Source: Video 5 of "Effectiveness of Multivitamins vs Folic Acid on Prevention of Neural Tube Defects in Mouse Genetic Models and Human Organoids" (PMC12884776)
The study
The authors grow elliptical neural tube-like organoids, each with a single lumen, from human iPS cells, and use them with mouse mutants to compare folic acid alone with folic acid-containing multivitamins/minerals (MVM).

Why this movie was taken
It is one of a set filmed in control, folic acid, MVM or inositol media to count cell divisions. This organoid is from the H2B-EGFP WTC iPS line, without the GCN5 deletion used elsewhere in the study, and was grown with MVM (label in frame) during iPS culture and throughout the 6-day induction. Green is H2B-EGFP, a histone tag marking chromatin in nuclei and mitotic chromosomes; no other channel is shown. Live spinning disc confocal imaging was done between induction days 5 and 6. Single panel, one frame every 3 min for 3 h (61 frames), clock in h:min:s. Scale bar 15 µm.

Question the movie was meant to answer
How many cells divide over 3 h in an organoid grown with MVM, for comparison with the other media?

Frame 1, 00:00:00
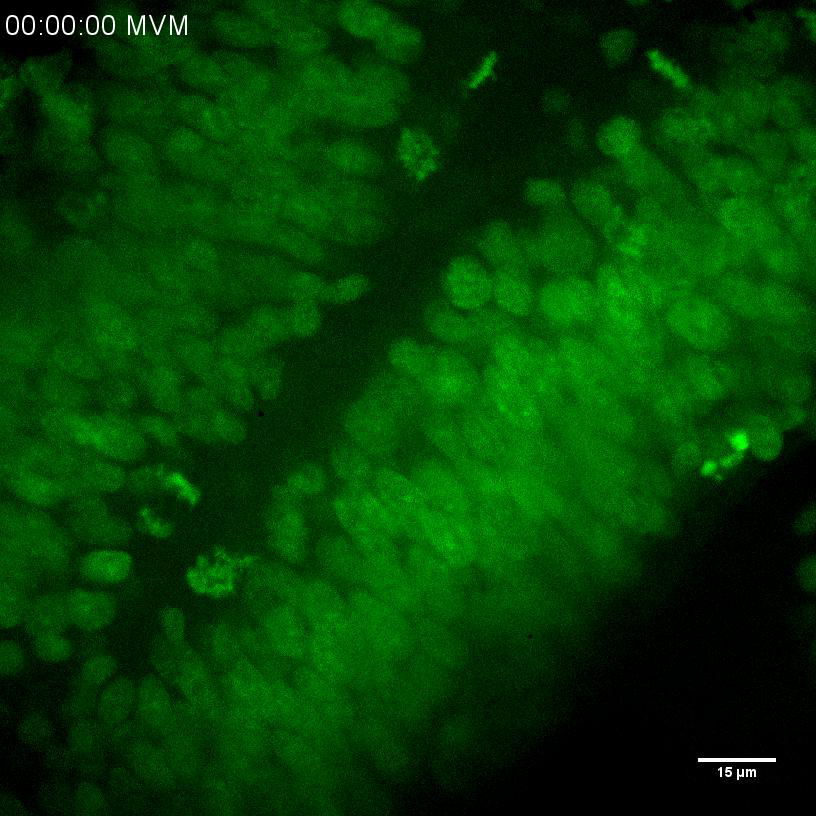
This organoid's wall is a neural tube-like epithelium, in which neural progenitors probably span from the lumen to the outer basal surface with their nuclei staggered at different depths. In the neural tube, such nuclei replicate DNA basally, move to the apical (luminal) side for mitosis and return afterwards, while divisions in the plane of the epithelium keep both daughters in it. H2B-EGFP shows chromatin only, so the nucleus-free band between the two walls includes the lumen and probably the unlabelled apical cytoplasm of bordering cells. The movie will count how many progenitors divide over 3 h in MVM; alone it cannot show whether MVM changes that rate.

The tissue is already proliferating, with crowded, mostly elongated interphase nuclei and condensed chromosomes concentrated beside the lumen. Two progenitors carry compact metaphase plates, two others have irregular, clumped chromosomes that suggest prometaphase, and one on the opposite wall appears to be in anaphase, its two chromatin masses about 8 µm apart roughly along the lumen, as expected for a planar division. A round, grainy nucleus at the lumen may be entering prophase. By contrast, the smooth, very bright chromatin globules at the basal edge are probably a dying cell's pyknotic fragments and should not be counted as a division.

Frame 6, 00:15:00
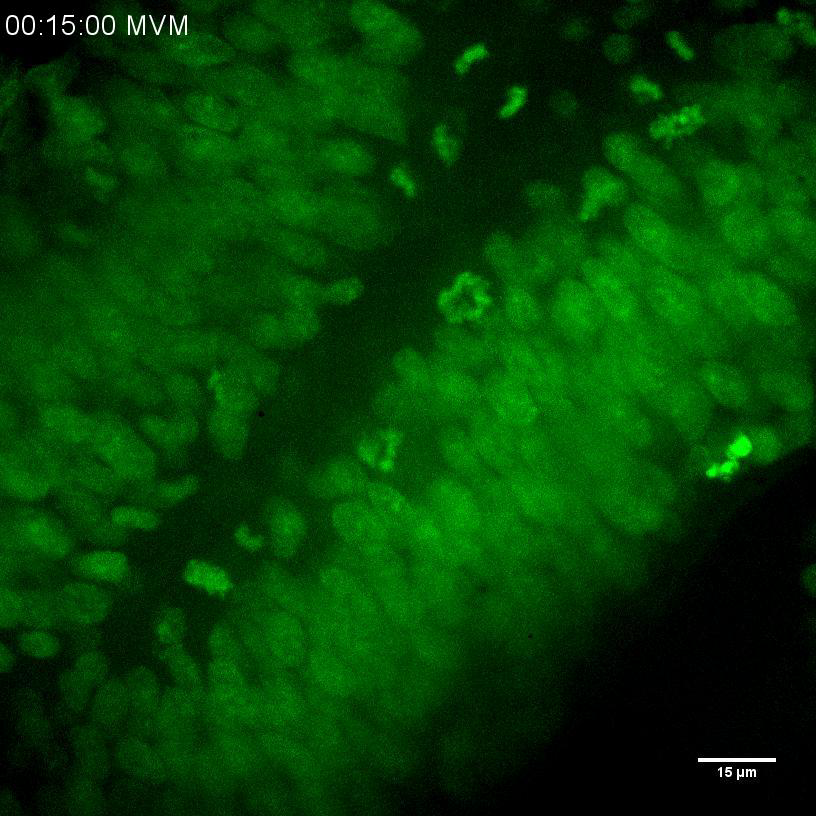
Three progenitors at the lumen pass the spindle checkpoint almost together. Their chromosomes are still joined at 6 min, split at 9 min, and form compact daughter masses 10–12 µm apart by 15 min. Anaphase is therefore fast, probably driven by APC/C activating separase to cut cohesin. Two pairs part along the lumen, as in planar division; the third parts across its long axis, but the local apical surface there is unclear. One of the three, which I called prometaphase, was probably a tilted metaphase plate, since it looked like a thin bar at 3 min. At the upper wall's outer edge, a dim plate single at 9 min gives way by 15 min to two masses about 12 µm apart, probably a fourth division, though too faint to count.

Alignment is slower. The other prometaphase cell needs most of the 15 min to gather its chromosomes into a broad plate. The grainy nucleus was indeed in prophase: its chromatin condenses into threads, then a prometaphase ring. More progenitors condense beside the lumen, one while shifting about 10 µm apically. The earlier anaphase pair is dimmer and probably decondensing, while the basal globules stay bright, supporting pyknosis.

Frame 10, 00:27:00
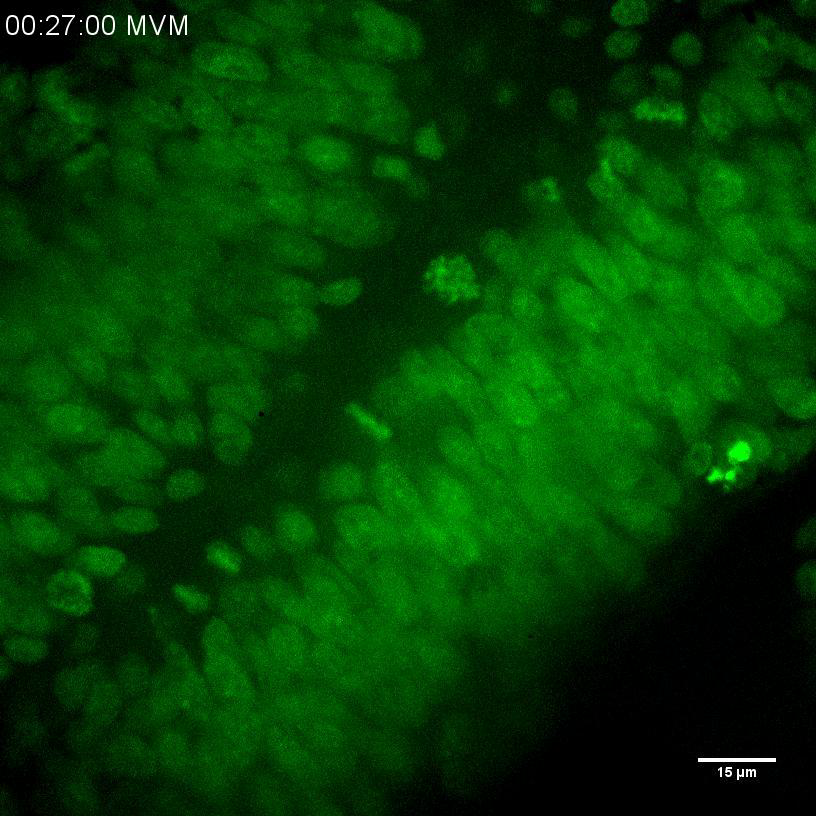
Two more progenitors pass the spindle checkpoint, so five anaphases have now begun on camera. One beside the lumen holds a plate at 15 min and two masses by 18 min; another splits a bar seen at 21 min into masses about 9 µm apart by 24 min and 12 µm by 27 min. Both pairs part roughly along the lumen, consistent with planar division.

Waiting for alignment varies much more than anaphase. One cell turns scattered chromosomes into a sharp plate standing across the lumen's axis, so its spindle probably points along the wall, ready to divide in plane. The neighbouring broad plate stays undivided throughout, and the ring cell fills into a rosette, probably a plate seen end-on, perhaps with kinetochores still unattached. On the opposite wall, another nucleus condenses into a ring.

Among the earlier daughters, one pair's chromatin broadens and dims, suggesting decondensation in telophase; another pair fades, possibly partly by leaving focus.

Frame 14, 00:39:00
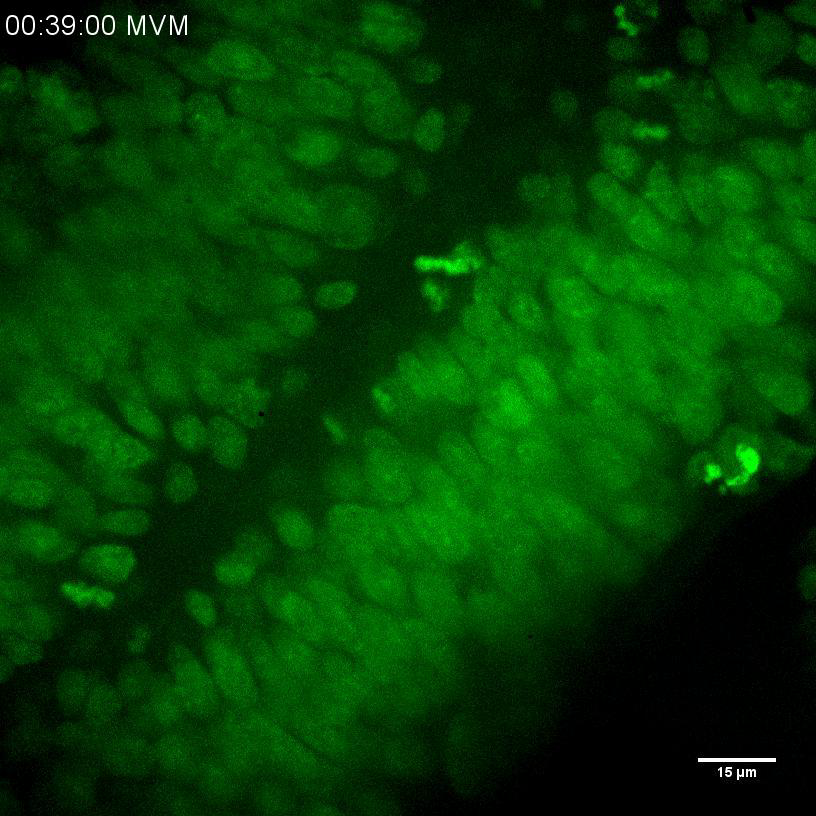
Two more progenitors pass the spindle checkpoint, bringing anaphases begun on camera to seven. The sharp plate is undivided at 33 min, splits by 36 min and yields masses about 11 µm apart along the lumen, the in-plane division its orientation predicted. The long-waiting broad plate becomes a curved, open figure at 36 min and two parallel bars about 10 µm apart by 39 min. Its delay was probably a held checkpoint, not a failed division.

The rosette turns edge-on by 30 min, supporting a plate seen end-on, then keeps changing angle, probably as spindle forces on astral microtubules rotate it. At 39 min a smaller mass lies about 6 µm from the bar: either a tilted anaphase or unaligned chromosomes, so I would not count it yet. On the opposite wall, the ring cell gathers its chromosomes into a plate by 36 min, and a grainy nucleus may be entering prophase.

The latest earlier daughters now have smoother, rounder chromatin, consistent with decondensation and nuclear reformation.

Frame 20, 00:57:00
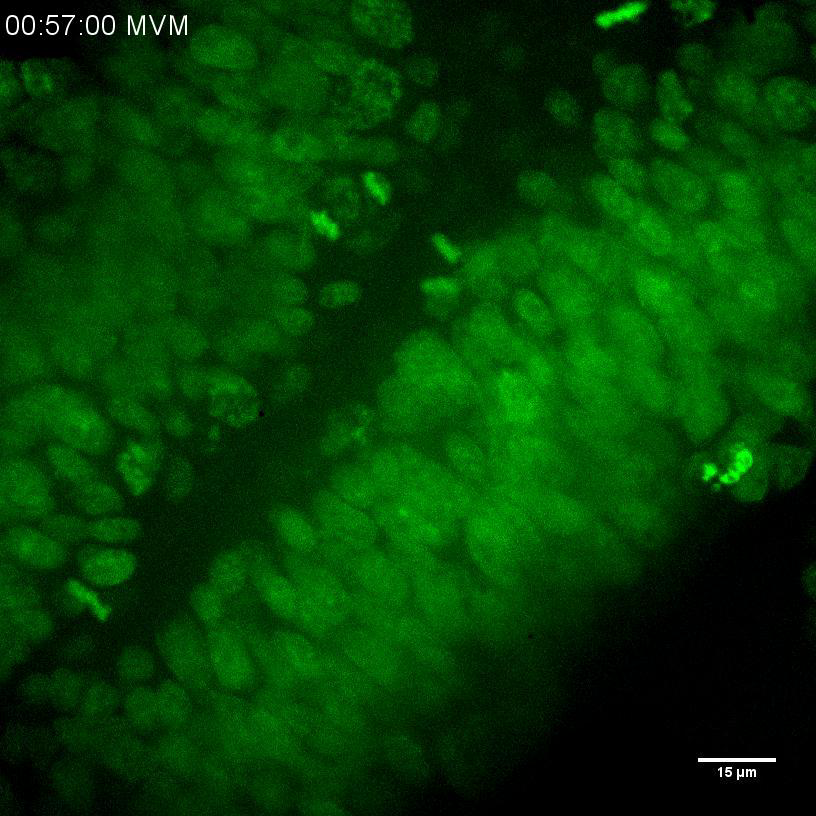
Two more progenitors pass the spindle checkpoint, making nine anaphases begun on camera. The rotating cell still holds a broad chromosome figure at 45 min and two parallel bars by 48 min, so the smaller mass seen at 39 min was not anaphase; it was probably unaligned chromosomes or overlapping chromatin. Across the lumen, condensed chromosomes first seen at 45 min open into a ring by 51 min and split by 54 min, ending about 12 µm apart along the wall, as in planar division. This cell probably condensed outside the focal plane.

Other cells wait in metaphase. Near the lumen, one ring resolves into a plate by 48 min and stays undivided. The opposite-wall plate, undivided since 36 min, swings to stand across the lumen's axis, probably as cortical forces turn its spindle into the epithelial plane. Several more nuclei develop coarse chromatin threads, suggesting prophase, while the 39-min daughter pair broadens and dims, consistent with decondensation.

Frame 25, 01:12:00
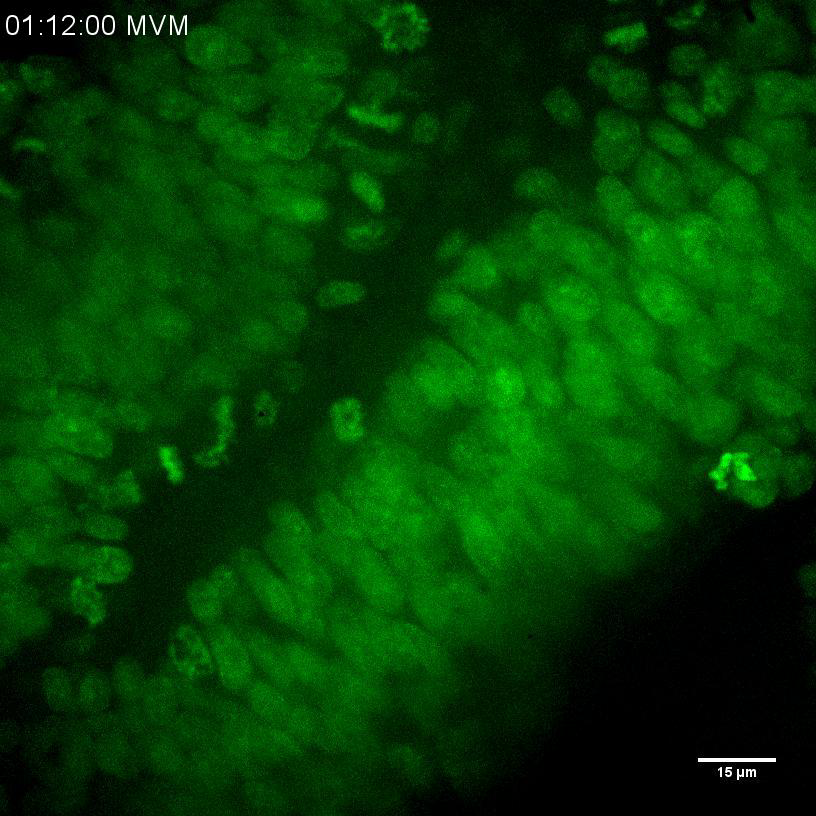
The wave of mitotic entry flagged earlier now reaches chromosome alignment. A large thread-filled nucleus is still round at 63 min, and a bar lies in its place by 66 min; another beside the lumen does the same between 66 and 69 min. Congression here seems faster than before, although focus shifts could shorten it. Another prophase nucleus gives way to a long, irregular figure, perhaps a neighbouring cell's.

I add one anaphase, making ten: near the outer edge of the upper wall, a bar at 66 min yields two curved masses about 9 µm apart by 72 min. It lies far from this lumen, so it may be a non-apical mitosis or reflect the section's geometry. A plate clipped by the field probably divided too. Across the lumen, a plate aligned at 60 min opens into a box at 72 min, either early anaphase or tilting.

The 54-min daughters broaden and dim; one shifts about 5 µm from the lumen, perhaps beginning its basal return. The bar between them is probably a neighbour's chromosomes, not a third daughter.

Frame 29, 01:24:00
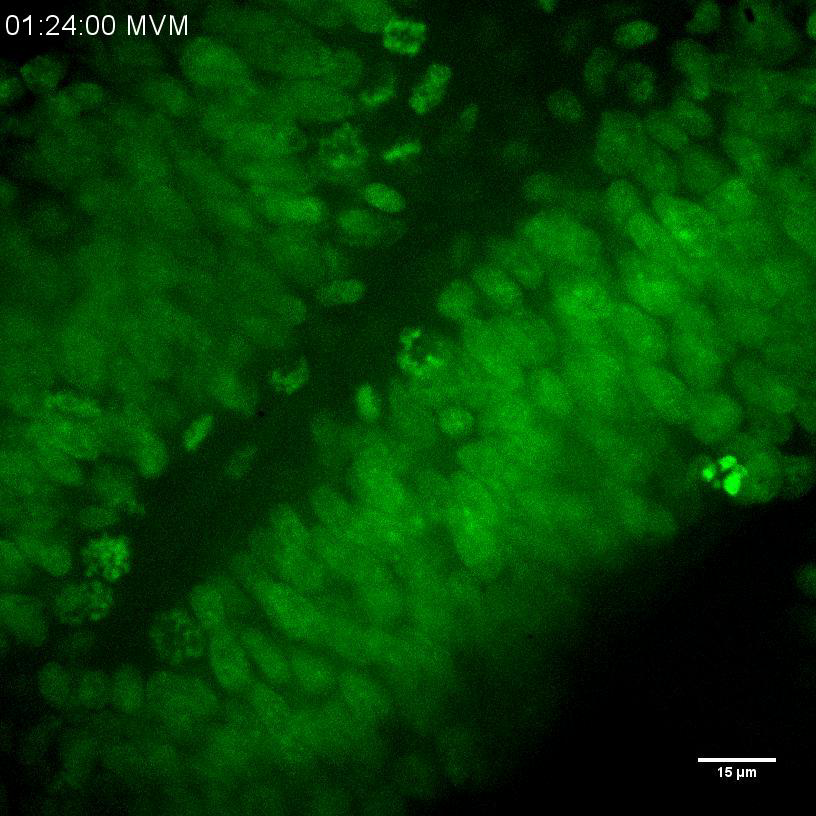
Three more progenitors pass the spindle checkpoint, making thirteen anaphases begun on camera. The box across the lumen was early anaphase rather than tilting, because its masses lie about 11 µm apart at 75 min. The broad plate on the upper wall holds until 78 min, then splits by 81 min and ends about 11 µm apart along the local apical edge, as in planar division. The long irregular figure turns into a speckled disc at 78 min, then gives two bars about 10 µm apart by 81 min. These seem to part across the lumen's axis, so this spindle may be oblique, although a neighbour's chromatin could mislead.

At the top, one ring resolves into a plate, while its neighbour's plate swings steeply between 78 and 81 min. Both are open boxes at 84 min, possibly early anaphase, so I leave them uncounted. At the lower end of the upper wall, the plate aligned since 36 min has turned into a ring and is still undivided at 81 min, so its checkpoint has probably been held far longer than its neighbours'.

Several other progenitors near the lumen show coarse chromatin threads or prometaphase rosettes, so entry continues without synchrony.

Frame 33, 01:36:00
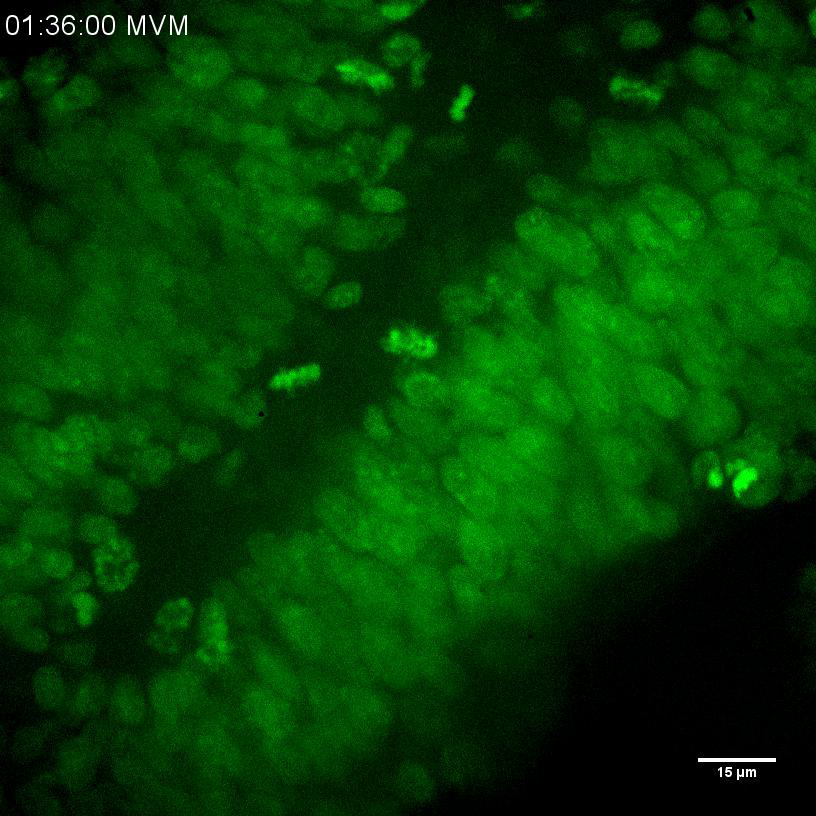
Two more progenitors pass the spindle checkpoint, making fifteen anaphases begun on camera. Both open boxes at the top were early anaphases: one gives masses about 11 µm apart at 87 min, the other separates to a similar distance by 90 min. The second pair seems to part toward the lumen, so its spindle may be oblique, although a crowded neighbour overlaps its inner mass. The long-waiting ring at the lower end is replaced at 87 min by a compact mass beside a dimmer one about 7 µm away, so it probably also divided, after more than an hour condensed; I leave it uncounted because the sister is uncertain.

Most activity is now chromosome alignment. The upper-wall prometaphase cell appearing at 87 min forms a plate by 93 min; the figure below it aligns by 90 min and waits. Across the lumen, a rosette persists through 93 min before a broad plate appears at 96 min, by congression or an end-on plate turning. Further up that wall, a threadlike nucleus also reaches a plate. Toward the other end, two cells remain rings or rosettes, perhaps awaiting kinetochore attachment.

The 81-min daughters broaden and dim, consistent with decondensation. The basal pyknotic globules regroup into fewer clumps without resembling mitosis.

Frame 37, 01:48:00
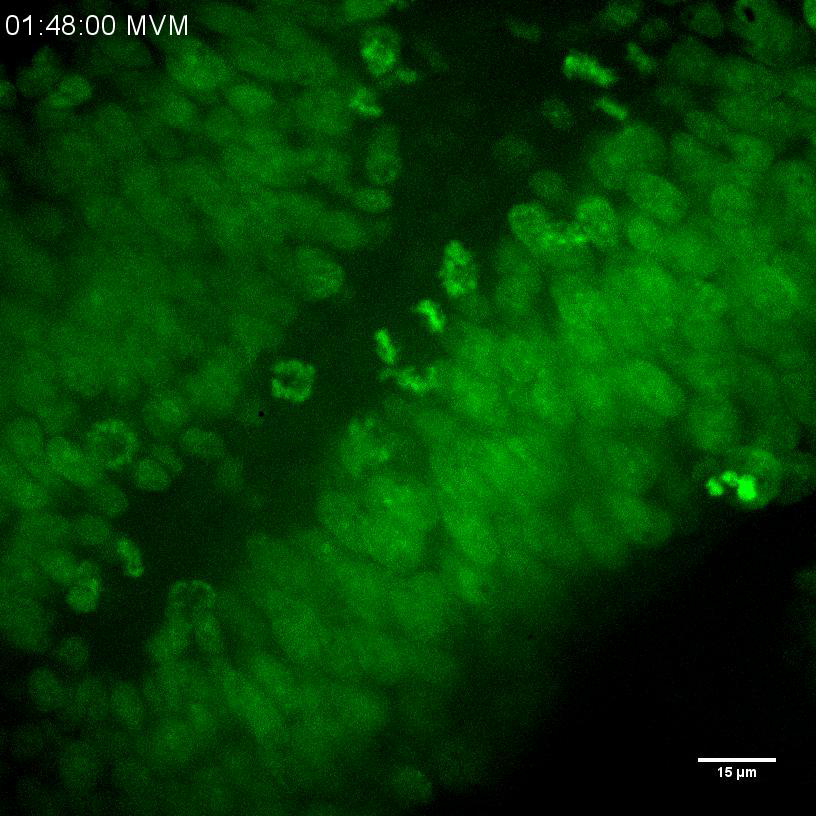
The progenitor across the lumen that had just formed a broad plate now divides, making sixteen clear anaphases begun on camera. Its plate reverts to an open rosette from 99 to 105 min, then two bars lie about 10 µm apart along the lumen at 108 min. The reversion suggests the aligned chromosomes tumbled with the spindle before it settled into the plane, rather than losing alignment. Two more anaphases near the top are probable: on the upper wall, masses appear about 9 µm apart by 105 min; across the lumen, parallel bars lie about 11 µm apart at 108 min. Neighbouring mitotic chromatin confuses both pairings.

The upper-wall plate stays undivided through 105 min, then becomes an open box, either early anaphase or turning end-on, so I leave it uncounted.

Mitotic entry continues. Beside the dividing cell, threaded chromatin at 102 min becomes an irregular bar by 105 min; several neighbours reach prometaphase. A lower-end rosette lasts through 105 min, then a thin bar and a second mass flank its place about 9–10 µm apart, a third probable anaphase, although an older nucleus overlaps the second mass.

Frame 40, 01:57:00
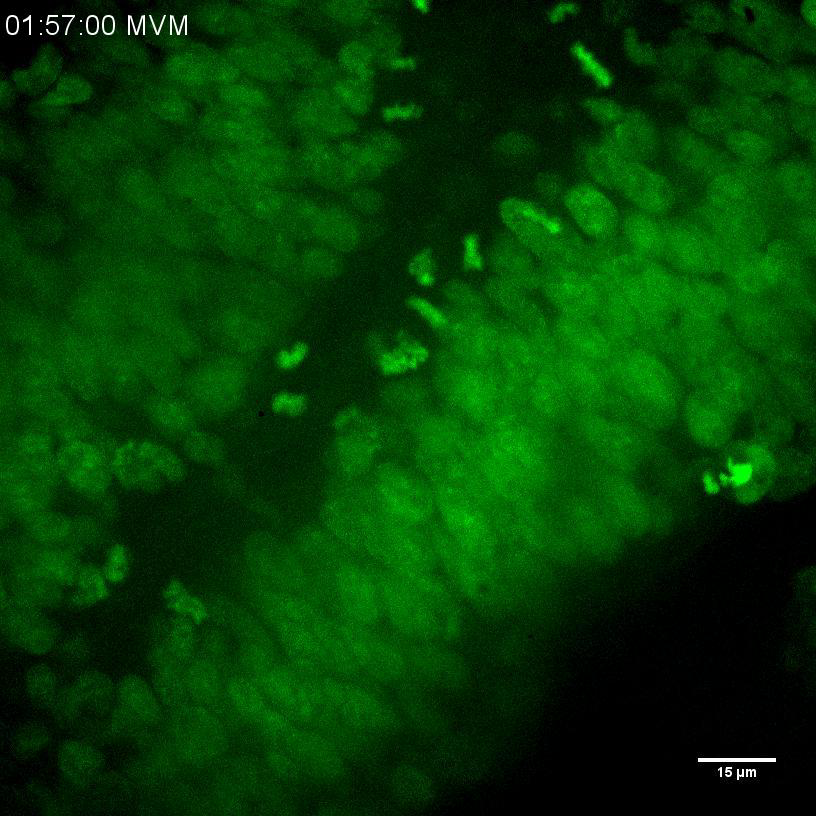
Three more progenitors pass the spindle checkpoint. The open box on the upper wall was early anaphase, since its masses lie about 10 µm apart at 111 min. Across the lumen, a speckled figure tightens to an oval at 111 min and splits by 114 min. At the top of the upper wall, a bar at 114 min becomes two parallel masses about 9 µm apart by 117 min, roughly along the local apical edge. The first two axes look more oblique. I also accept the parallel bars near the top opposite, which keep their spacing on either side of a neighbour's plate and dim as in telophase, making twenty anaphases begun on camera.

At the lower end, the bar and its partner mass round up together like reforming nuclei. This supports the division suspected there, which I still count only as probable because an older nucleus overlaps one sister.

Two sharp plates across the lumen remain undivided: the top one, and one that aligned from an irregular figure by 114 min. Other cells stay in prometaphase, so supply into division continues.

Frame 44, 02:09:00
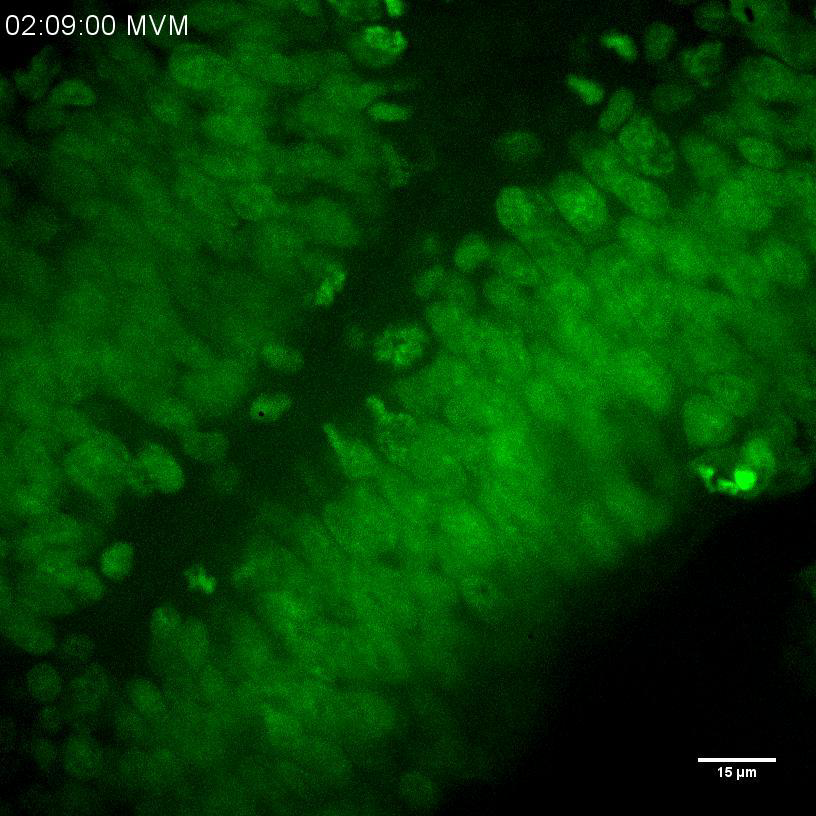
One more progenitor clearly passes the spindle checkpoint, making twenty-one anaphases begun on camera. The top plate across the lumen opens into a box at 120 min, then gives bars about 11 µm apart along the lumen by 123 min, as in planar division. The other sharp plate shortens and fades without a visible pair, so it probably left focus, and I leave it uncounted.

Mostly, earlier divisions are ending. Daughter chromatin on both walls loses its bar shape and becomes rounder and dimmer, consistent with decondensation and nuclear reformation.

The large rosette alternates between a speckled disc and a broad plate, so its chromosomes probably tumble with the spindle while the checkpoint holds. Lower on that wall, two parallel bars about 10 µm apart at 129 min may be a new anaphase, although threaded chromatin beside them confuses the pairing. Toward the lower end, two bars lie about 10 µm apart at 126 min, a probable anaphase; one already shows at 123 min beside a rosette, so they may instead belong to different cells. Condensed figures newly visible on the upper wall, and threaded nuclei opposite, suggest mitotic entry continues.

